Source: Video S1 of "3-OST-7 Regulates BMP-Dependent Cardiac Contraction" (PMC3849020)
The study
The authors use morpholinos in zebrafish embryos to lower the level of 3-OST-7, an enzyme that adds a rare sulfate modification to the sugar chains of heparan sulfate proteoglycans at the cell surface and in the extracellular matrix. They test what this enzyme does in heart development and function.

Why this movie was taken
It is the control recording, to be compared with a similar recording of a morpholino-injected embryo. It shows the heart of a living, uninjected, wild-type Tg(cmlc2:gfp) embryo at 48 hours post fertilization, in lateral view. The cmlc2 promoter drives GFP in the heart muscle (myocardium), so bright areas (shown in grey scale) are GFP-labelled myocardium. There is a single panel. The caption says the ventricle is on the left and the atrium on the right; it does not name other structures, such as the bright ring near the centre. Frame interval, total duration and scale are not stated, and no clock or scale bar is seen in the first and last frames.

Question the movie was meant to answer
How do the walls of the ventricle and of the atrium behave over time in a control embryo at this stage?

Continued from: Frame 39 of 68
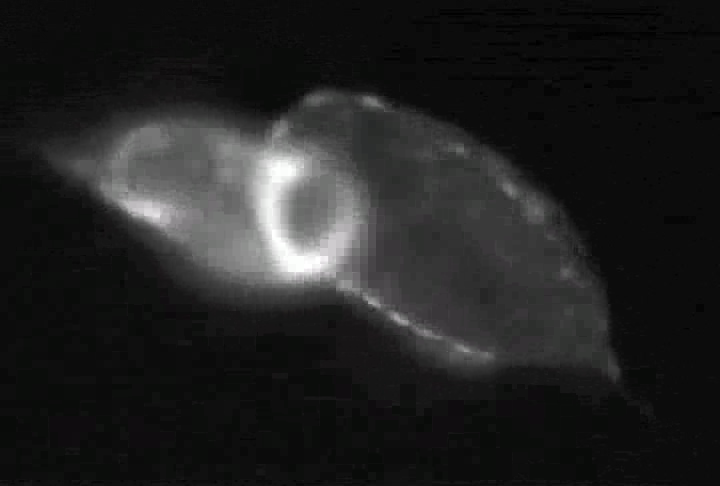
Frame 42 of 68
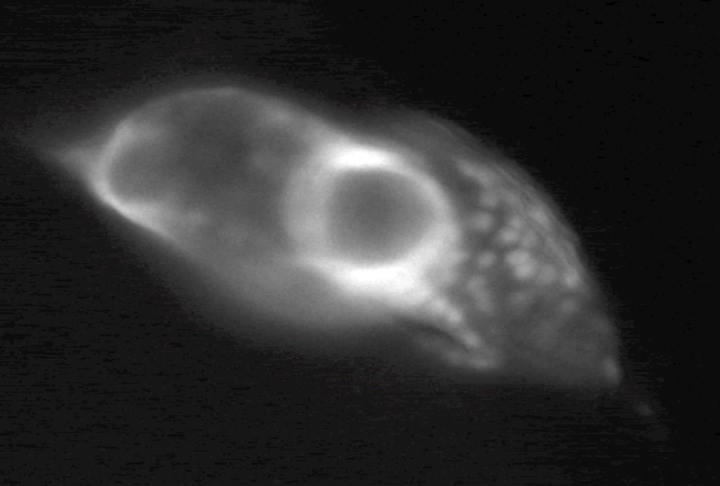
The ventricle ends systole, pauses, and is then refilled by the sixth recorded atrial contraction. During the pause the canal hardly moves and only the atrium's venous edge begins to draw in, yet the collar's atrial side fades. With so little canal travel, early relaxation of canal muscle is favoured over pull, though tilting remains possible.

Atrial contraction then becomes clear near the venous end, where the outer wall draws inward and the face brightens while the wall above the canal still bulges. The ventricle is still short but starts to broaden, and the canal opening is slightly wider, so both relax before the main transfer.

In the next step the atrium shortens, the canal swings toward it and opens much wider, and the ventricle lengthens and dims. Atrial cardiomyocytes crowd face-on, while the lower wall becomes a short, doubled strand at the canal. This supports folding as well as shortening, although near and far walls could overlap.

A similar state recurs eight frames after frame 34, but slightly earlier in filling, as expected for regular pacing with a period slightly above eight frames.

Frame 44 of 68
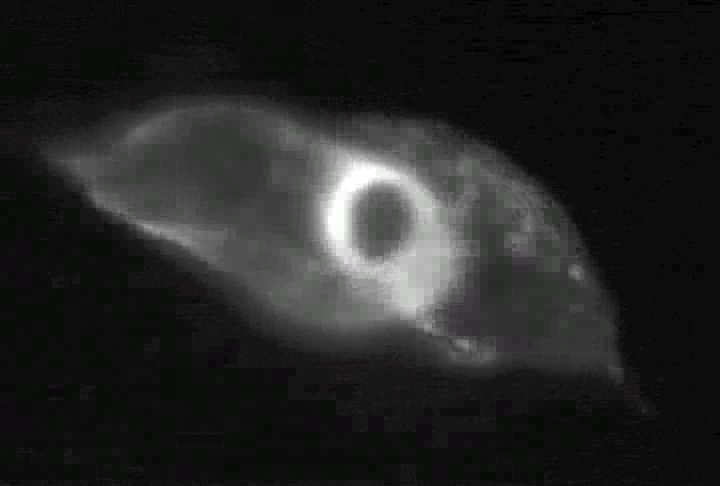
The canal constricts as the ventricle finishes filling, and the sixth recorded ventricular systole then begins while the atrium relaxes. In the first step the collar's ventricular edge moves toward the atrium as its atrial edge stays put. In the second the atrial edge moves in while the ventricular edge holds. This order should not be read as a ventricle-to-atrium contraction wave: active constriction is probably superimposed on canal travel, first from the last atrial shortening, then from early ventricular pull. The opening loses more width than height, so tilting probably contributes.

The ventricle stays broad through the first step, with its outflow end dimming. Its upper wall then lowers along its whole length and the collar's ventricular side brightens, although the canal has hardly begun to travel toward the outflow. Ejection has probably begun, with most of the ventricle's long-axis shortening still ahead.

Face-on atrial cardiomyocytes fade first toward the venous end, then across most of the wall as it bulges above the canal. This fits venous-first relaxation, as at frame 18, although compression again blurs these cells.

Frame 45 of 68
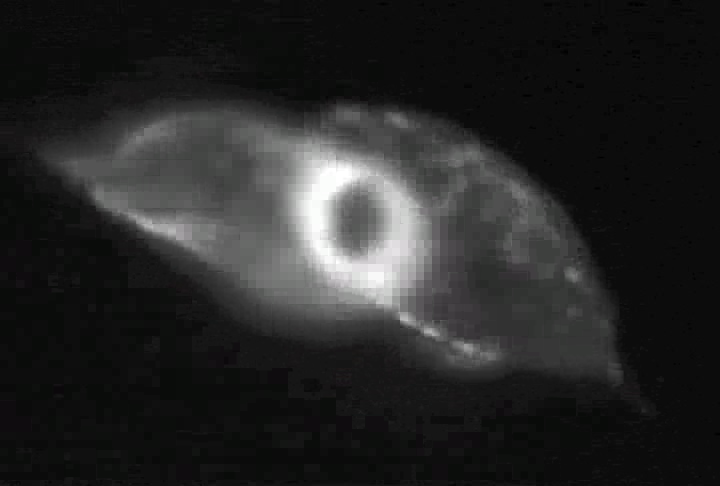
The ventricle moves into the main part of systole, and its shortening now carries the canal toward the outflow and stretches the relaxed atrium. Both edges of the canal opening travel in the same direction by similar amounts, so this step is mostly transport with slight further narrowing. That supports the frame 44 reading that constriction comes first and ventricular pull second. The upper ventricular wall lowers and the face brightens, especially beside the canal, as shortening cardiomyocytes probably thicken and overlap. The lumen remains broad toward the outflow, so ejection is probably far from complete.

The diffuse tissue on the collar's lower atrial side gathers into a compact, brighter ring, probably through reorientation as well as muscle bunching.

Atrial stretch is concentrated near the canal: the wall bulges above it, bringing bright cardiomyocytes to its edge, and the lower beaded line lengthens at its canal end. The outer wall near the venous end barely moves, so the atrium is probably anchored there.

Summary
The 48-hour zebrafish heart works as two muscular chambers in series, alternately contracting and joined by a canal that narrows and widens once per beat. Times are frame numbers, because real intervals are unknown; my notes stop at frame 45. Matching repeated states across the recording gives a regular period of about 8.3 frames, with the ventricle fullest around frames 1, 10, 18, 26, 34–35 and 43. Six ventricular contractions begin by frame 45.

In each beat, atrial contraction appears first near the venous end when resolved (frames 8, 16, 24, 33, 41). The ventricle starts to broaden, then atrial cardiomyocytes crowd together, the canal swings toward the atrium and opens widest, and the ventricle lengthens and dims (frames 9, 17, 25, 42). The canal begins to narrow while the ventricle is still filling (frames 10, 18, 26, 43). The upper ventricular wall then descends, and the shortening ventricle carries the canal toward the outflow and stretches the relaxing atrium (frames 4–6, 13, 20–22, 28–30, 39, 45). In other wild-type zebrafish embryos contraction likewise starts at the inflow, crosses the atrium, then reaches the ventricle (PMC3473062); calcium and blood were not imaged here.

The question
The movie answers the question clearly for wall motion. In this control embryo, both chamber walls move strongly and rhythmically, in alternation. The ventricular wall bows out around a wide lumen in frames 1 and 34, then is shortest and narrowest around frames 6–7, 15, 23 and 32. The atrial wall does the reverse: compact with crowded cardiomyocytes in frames 1 and 34, ballooned and thin-walled around frames 6–7, 15, 23 and 32. Frames 25 and 33 catch the transition, with the atrium emptying and the ventricle still filling.

It answers only partly for absolute rate, ejection and conduction, since timing, scale and blood are missing. One embryo in one view cannot show normal variation, or what 3-OST-7 does.

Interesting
1. The canal behaves partly like a sphincter. Its opening has lost nearly half of its eventual narrowing before the upper ventricular wall descends much, and stays narrow through systole. It reopens slightly near the end of systole, but most widening accompanies atrial emptying. I am fairly confident of the order, less of active constriction, because recoil after atrial emptying and tilting could contribute. Nor need it seal: in other embryos, reversing flow through the canal is prominent at this age, before leaflets form (PMC2773122). Fast light-sheet imaging of myocardium, endocardium and blood cells would test it.

2. The ventricle may help fill the atrium. Atrial bulging starts with relaxation, then the chamber lengthens as the canal is pulled toward the outflow while both far ends hardly move. Coupling is clear; its contribution to filling is uncertain. Atrial volume could be measured while ventricular contraction alone is blocked, for example in *half-hearted* (*vmhc*) mutants.

3. Atrial shape change seems uneven. The lower wall near the canal lengthens into a beaded line, then bunches or folds (frame 33), while the venous end moves far less than the canal, drawing in slightly at each atrial contraction. Local compliance or tethering might cause this. Confidence is moderate, because walls overlap. Tracking membrane- and nucleus-labelled cardiomyocytes in 3D would separate folding from cell stretch.

